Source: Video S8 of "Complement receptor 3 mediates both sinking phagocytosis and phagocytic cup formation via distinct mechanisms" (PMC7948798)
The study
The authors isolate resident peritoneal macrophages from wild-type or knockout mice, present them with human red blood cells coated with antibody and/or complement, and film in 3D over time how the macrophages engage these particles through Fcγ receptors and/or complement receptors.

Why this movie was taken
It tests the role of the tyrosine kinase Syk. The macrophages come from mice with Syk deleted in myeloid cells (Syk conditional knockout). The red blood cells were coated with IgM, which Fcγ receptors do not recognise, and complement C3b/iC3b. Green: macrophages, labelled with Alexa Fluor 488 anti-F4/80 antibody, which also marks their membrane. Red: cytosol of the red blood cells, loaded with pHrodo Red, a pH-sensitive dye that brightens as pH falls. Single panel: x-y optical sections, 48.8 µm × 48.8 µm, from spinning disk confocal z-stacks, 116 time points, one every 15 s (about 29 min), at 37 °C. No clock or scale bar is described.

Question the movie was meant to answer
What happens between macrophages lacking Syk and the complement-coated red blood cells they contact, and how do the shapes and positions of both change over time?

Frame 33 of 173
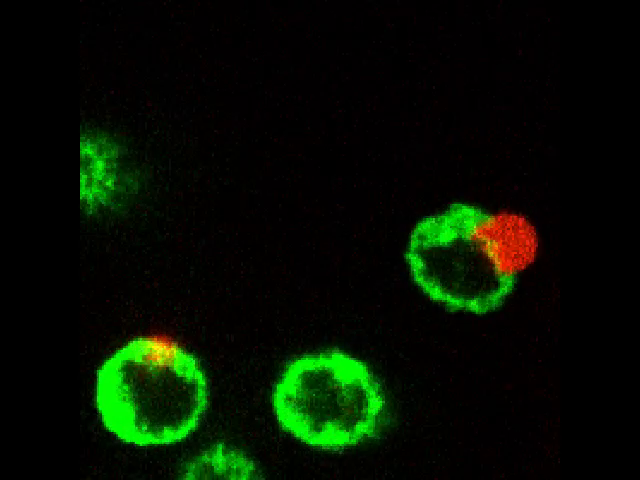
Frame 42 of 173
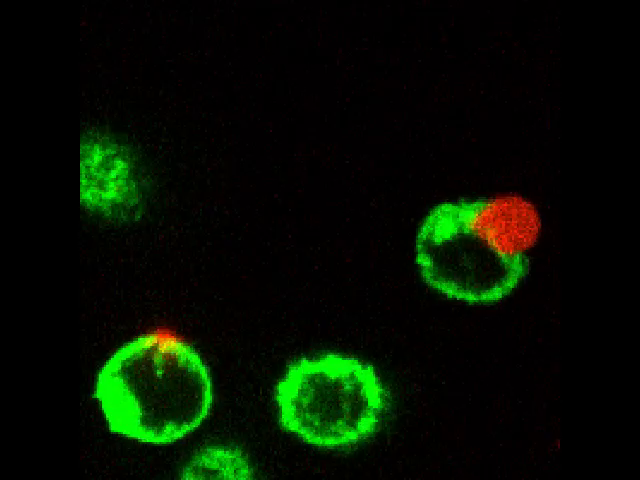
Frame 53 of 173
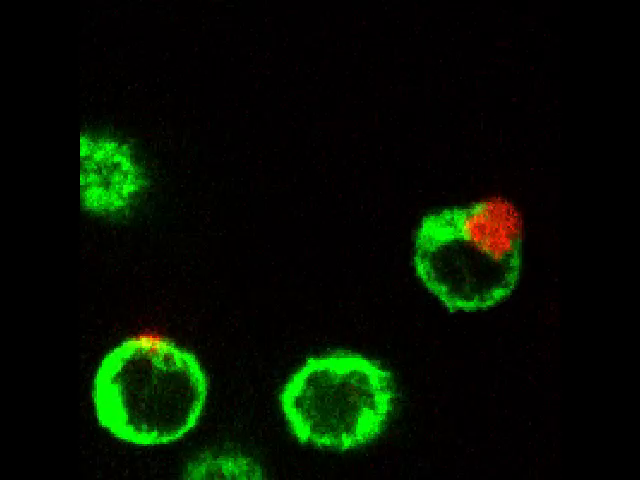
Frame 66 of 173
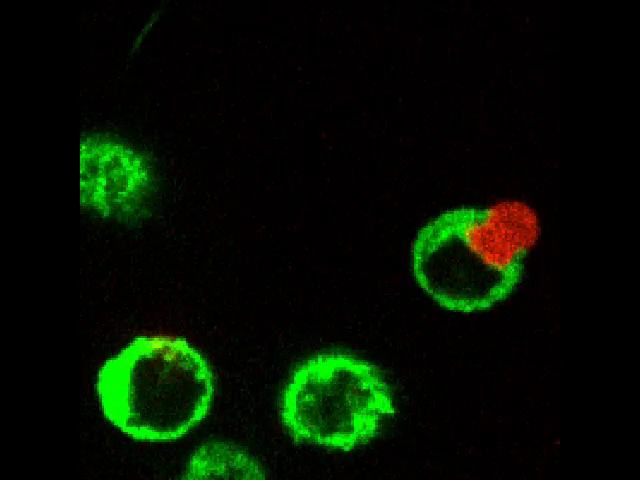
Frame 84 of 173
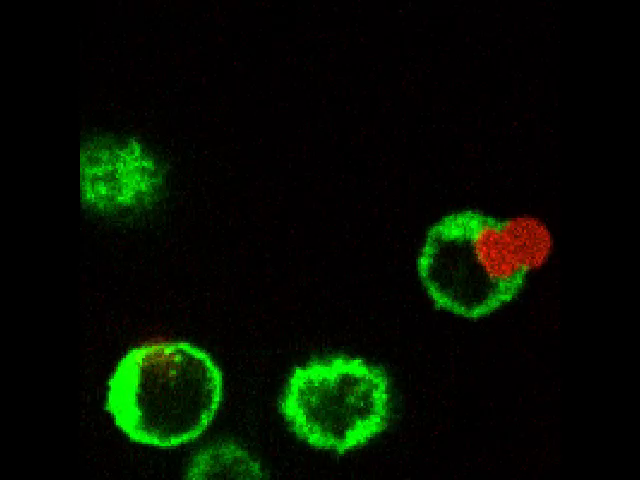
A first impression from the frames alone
Sinking and constriction come first; membrane covers the prey only at the end. The frames show this Syk-deficient cell drawing prey inward with a bare outer face, then pinching it to an hourglass. Only after about frame 123 does thin F4/80-labelled membrane appear beside the outer lobe. By frame 163-168 the visible prey lies inside the cell outline. The classic picture treats sinking and protrusive wrapping as alternatives, but here one cell seems to use them in sequence, minutes apart. That would make complement uptake without Syk a two-stage process whose second stage is rate-limiting. That Syk loss separates the stages is inference, since there is no matched wild type in this movie.

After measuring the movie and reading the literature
Sinking red cell finally covered by macrophage membrane
In one optical slice of one macrophage lacking Syk, a red blood cell is squeezed into an hourglass whose outer half looks bare for about ten minutes before membrane closes over it in about five; the paper already reports sinking mixed with membrane extension, and its 3D figure shows a small membrane extension on this same red cell much earlier.

The decisive test, cover of this prey through the whole z-stack over time, cannot be run on this single-section file, and the one 3D view available counts against a strict two-stage reading.

Two macrophages lacking Syk each hold a complement-coated red cell. The first reader proposed that one first sinks and constricts its prey and only later wraps it. In the slice that is largely what is seen, in one cell. After removing duplicate frames and red-to-green leak, the outer lobe has no detectable membrane label near its tip from about 10.5 to 20 min, although the lip at its base is detected. From frame 123-126 a thin rim rises on one side, then the other, and weak label is at the tip by frame 150-153. The tip-to-rim gap falls from 2.5-3.9 µm to nothing, but thresholded cover rises and falls on the way.

Two facts weaken the staged reading. Constriction is not over when cover begins: the neck goes from 5.2 to 3.8 µm beforehand and from 3.8 to 2.3 µm while the rim advances, and most emptying of the outer lobe belongs to that same period. And the paper's 3D view of this same prey at 360 s shows a finger- or ruffle-like extension on the exposed red cell, more than 15 minutes before the rim enters this slice. It is local; the extended-focus view still shows a mostly bare outer half.

The order is not general. It appears in 2 of 4 completed uptakes seen in section: this one and an adaptor double knockout, S11. The other Syk-deficient movie, S9, shows an early lip with simultaneous sinking and cover, and the completed prey in S14 is enfolded broadly. The neighbouring cell here stays a stalled hourglass. One wild-type 3D movie shows closure without a visible hourglass.

A rate-limiting second stage is not shown: the hourglass pause lasts roughly 9 minutes, the cover about 5. What triggers the cover, whether the prey is sealed, and whether Syk loss matters are untested.

The authors describe nearly all of this: hourglass squeezing, slow or stalled sinking, variable protrusion around the portal, including a Syk-deficient example in Fig. 11B, and sinking combined with an enfolding extension. Dumbbell stalling and sudden entry are described for IgG-coated soft particles (PMC8585483). Figs 3 and 4 and supplementary Figs S1-S2 were not opened. What remains is a timing relation measured in one slice of one cell. The best account is overlapping squeezing and intermittent protrusion.

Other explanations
1. True two-stage programme, sinking then delayed protrusive wrapping (about 8%). For: order in this slice and in S11; the neighbouring prey stays an hourglass with its lip at the neck to the end. Against: early extension in Fig. 5A 3D; S9 and the enfolded prey of S14 lack the order; constriction continues during cover.
2. Section effect: membrane already lay over the lobe out of plane and rotated into view (about 11%). For: the neighbouring prey enters and leaves the slice (red area 1-35 µm2); red section of this prey dips at k about 35; early extension in 3D; rim cover above threshold rises and falls rather than growing steadily. Against: the tip-to-rim gap closes and ends in cover; extended focus at 360 s still shows a largely bare outer half.
3. Passive: the lip slides over a draining lobe as the prey is squeezed in, without protrusion (about 5%). For: the outer lobe shrinks 5.4 to 3.1 µm and starts shrinking before the rim appears. Against: the rim is within about 30 degrees of the tip while the lobe is still about 4.4 µm wide.
4. Display, bleaching or dye-leak artefact (<1%). Green fades (rim intensity 182 to 87), which would hide a late rim, not create one; leak is subtracted and the rim is sharp in the green channel.

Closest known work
Nearest: PMC7948798 (source, opened in passages): same cell, hourglass, slow or stalled sinking, protrusions around the portal, combined sinking and enfolding. Left as new: only the timing of rim advance against neck narrowing, in one slice of one cell.
PMC8191298 (commentary, opened in passages): repeats red cells squeezing through narrow orifices into hourglass shapes in Syk-deleted cells and discusses interplay of sinking, ruffles and cups; no ordered two-stage claim in the passages read.
PMC8585483 (opened in passages): IgG-coated soft particles in RAW macrophages become dumbbell-shaped and stall, or pop in suddenly after squeezing; it cites the source for constriction in complement uptake. Similar shape, stall and late sudden entry; different receptor, cell and probe (F-actin).
PMC2991294 and PMC13061334 (cup models; found in search, abstracts only): background on engulfment dynamics.
Kaplan, Patel and Harrison, and Jaumouille were seen only as cited in the source, not opened.

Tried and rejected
Absolute membrane reach from a fitted cell centre: rejected, the circle fit flips between two radii; only the tip-to-rim gap is kept. One outside-area spike at k=104-105 is a fitting fault. Steady rim advance: rejected, thresholded cover rises and falls. Prey volume loss or tip pinching: red section falls about 45%, but a single slice cannot decide. Counting unique time points in the other movies failed for lack of memory, so their timings are not quoted. Rim cover was not measured in the other movies; they were compared by eye. Wild-type comparison rests on one 3D movie. No paper reporting this order was found in five searches.

